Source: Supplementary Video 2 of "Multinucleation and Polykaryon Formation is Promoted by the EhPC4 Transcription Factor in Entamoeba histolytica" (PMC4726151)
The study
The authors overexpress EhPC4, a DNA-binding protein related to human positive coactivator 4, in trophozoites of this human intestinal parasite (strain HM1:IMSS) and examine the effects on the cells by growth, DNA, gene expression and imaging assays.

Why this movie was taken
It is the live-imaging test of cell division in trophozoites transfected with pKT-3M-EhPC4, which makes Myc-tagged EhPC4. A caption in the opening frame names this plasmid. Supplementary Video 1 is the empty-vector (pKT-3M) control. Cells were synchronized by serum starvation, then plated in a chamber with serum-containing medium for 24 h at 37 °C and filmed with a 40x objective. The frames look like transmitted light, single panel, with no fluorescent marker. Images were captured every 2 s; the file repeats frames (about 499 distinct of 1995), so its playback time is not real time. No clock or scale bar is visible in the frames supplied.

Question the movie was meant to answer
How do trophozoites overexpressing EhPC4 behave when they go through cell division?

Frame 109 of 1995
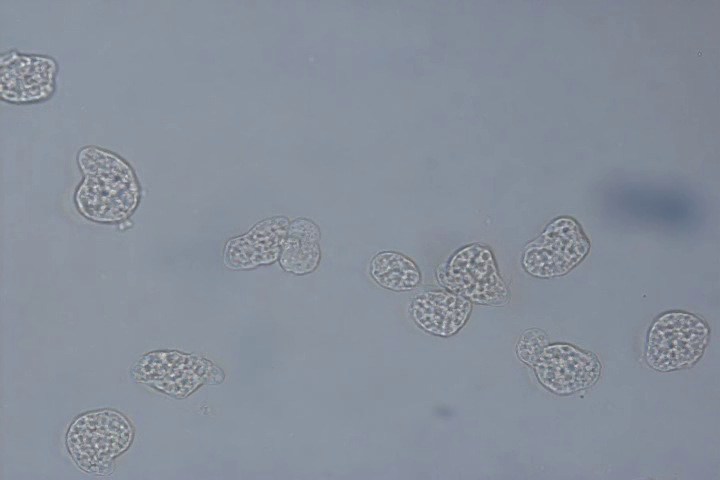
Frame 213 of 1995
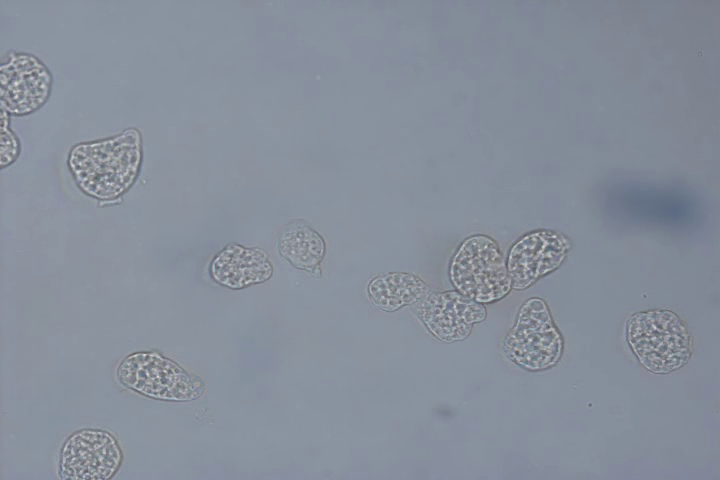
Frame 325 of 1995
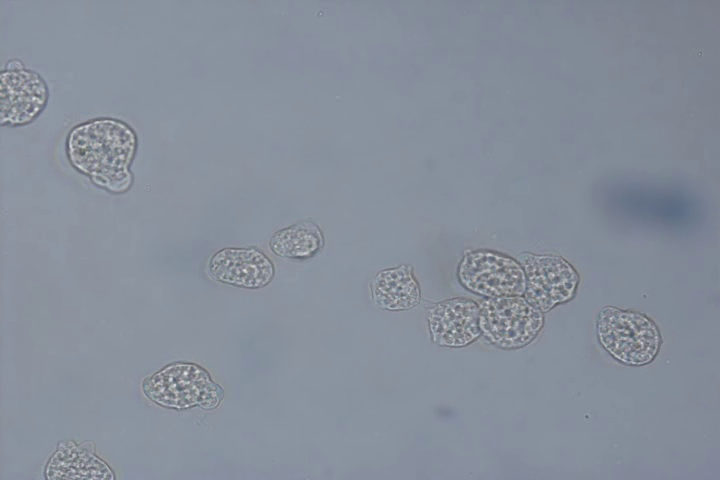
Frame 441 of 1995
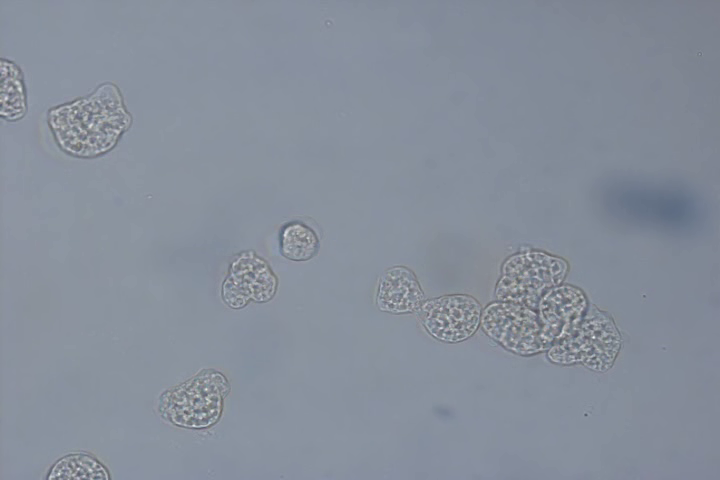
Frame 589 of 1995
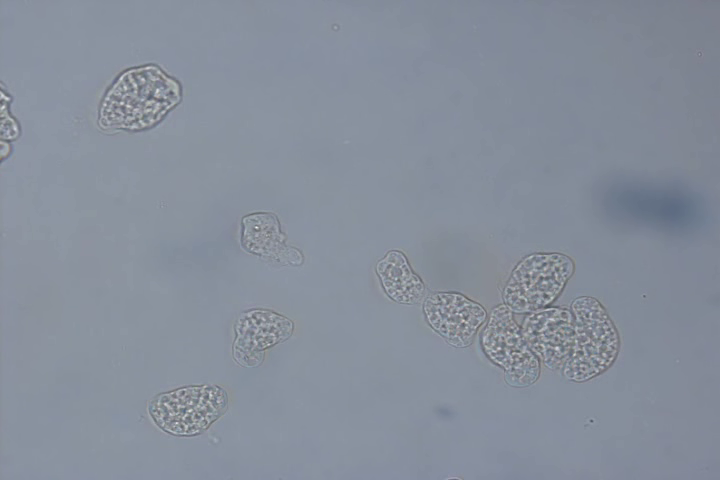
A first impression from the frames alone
One cell-cell link repeatedly widens, thins, shortens and stretches again. A broad granular neck at 213-228 thins to a thread at 325-342, shortens at 441-513, stretches at 681-793, and is seen again as a drawn-out tip and thread at 911-981. Simple stretch-to-break abscission should be one-way. Reversals suggest that bridge contraction and daughter traction compete, with neither winning. The bridge may be actively contractile; an elastic membrane tether is the alternative.

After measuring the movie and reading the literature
Amoeba sisters' bridge vanishes before they merge
In one pair of half-divided amoebae the joining strand thins, shortens and stretches again, as the paper says, but it also drops out of view twice, the second time for about three and a half minutes, before the two cells merge into one.

What cannot be tested comes first: there is no marker for actin, myosin or membrane and no force measurement, so no mechanism is shown. Everything on the gap rests on one pair of cells.

By eye this pair's junction goes from a granular neck (201-245) to a thread (301-341), a short link (429-605) and a long thread (645-813). Measured gaps agree: 12-15 px, 1-7 px, 27 px, 18 px. The reversals are real.

They are also ordinary. Both other movies, including the empty-vector control, show necks that narrow, widen and narrow again (2 of 2). The source paper reports several attempts to break the bridge and then contraction, and Figure 3G shows this very pair. In an earlier study 8 of 40 E. histolytica divisions ended with a long thin bridge that contracted and halves that fused.

A contractile bridge locked in a draw with crawling is not established. The gap follows the positions of the two cells at 613-813, and the largest shortening (41 to 14 px, 861-945) occurs as the upper cell lengthens from 44 to 69 px. These correlations cannot exclude pulling by the strand.

The strand is not continuously visible. A ridge detector finds it in 38 of 38 sampled frames at 301-399 and 609-812 and 8 of 9 at 905-980, but in 0 of 9 at 829-900 and 0 of 42 at 985-1320. At matched gaps of 28 px or less the later score is 0 of 17. The 829-900 gaps are all longer than any control. Added artificial threads were found in 21 of 21 frames at normal contrast, 12 of 21 at three quarters, and 0 of 21 at half. So a normal thread was absent for 985-1320, but a fainter one may have survived. From 1321 to 1640, 2 of 33 scored frames passed, both just before visible contact, and some paths ran to a third cell. By eye nothing is seen from about 985 until about 1617, about 210 s on the inferred clock. The outlines then coalesce at about 1641-1677 and stay together.

Frames matching the 100 s and 200 s panels of Figure 3G, where a bridge is outlined, show none in this compressed file. Either a faint thread persisted or the sisters parted and fused again, which would qualify the paper's statement that no fusion was seen. I give full separation 30%. Uncompressed images or a membrane dye would decide.

Seen: reversals, loss of a normal-contrast strand, merging outlines. Inferred: clock, sisterhood, cytoplasmic fusion. The stated finding is largely in the source paper; the gap is a one-pair side result.

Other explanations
1. Actively contractile bridge competing with traction. About 15%. For: repeated returns. Against: no strand is detected during most of the 861-945 shortening, and cell elongation accounts for it, but a fainter thread would be missed. 'Neither winning' fails: the pair merges. Laser cutting and actin/myosin imaging cannot be done here.
2. Passive elastic tether. About 30%; it can be true together with the best explanation. For: taut straight threads at 645-813, pointed tip at 901-985. Against: no obvious recoil at loss, by eye only.
3. One persistent thread too faint or out of focus. About 60% for 825-900 and 40-45% for 985-1617. For: the detector misses threads at half the usual contrast (0/21), all 829-900 gaps exceed the control gaps, a stub stays on the upper cell to about 1053, facing edges re-join. Against: 0/17 at matched gaps and 21/21 for injected threads of usual contrast; by eye nothing is seen.
4. Mistaken identity or overlap rather than fusion. About 10%. The merged outline moves as one with no internal border for about 300 frames. Cytoplasmic or membrane continuity is untested.

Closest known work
PMC2659751 (opened by passages; nearest): wild-type-like E. histolytica, 8 of 40 divisions had bridges that became long and thin, were not severed, then contracted, and the halves fused (Video S3, not viewed). Same behaviour and fate. Left as new: only the possible complete loss of the link before merging, in one pair.
PMC4726151 (source, opened): same pair, repeated attempts then contraction; visible loss not mentioned and fusion said not to occur.
PMC6079502 (opened by passages): E. invadens giant cells re-join when the membrane bridge is not severed (Fig. 5A); its authors saw no cell fusion in E. histolytica time-lapse.
PMC6562445 (abstract only): Dictyostelium midwife cytokinesis; related mechanics, no reversal reported there.

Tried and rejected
Tracking of the lower cell failed in a check and outside about 321-1320; those stretches carry no gap numbers. In 1321-1640 the nearest body may be a third cell, which touches the upper cell near 1473. Control neck widths are unreliable before 541 and read zero at 1213 to about 1330 although a neck is visible by eye. Frame splicing, drift and the opening caption do not explain the reversals. No third cell is seen to cut the strand at 813-825 or 981-985. My first statement that gaps at 829-900 overlap the positive controls was wrong and is withdrawn.

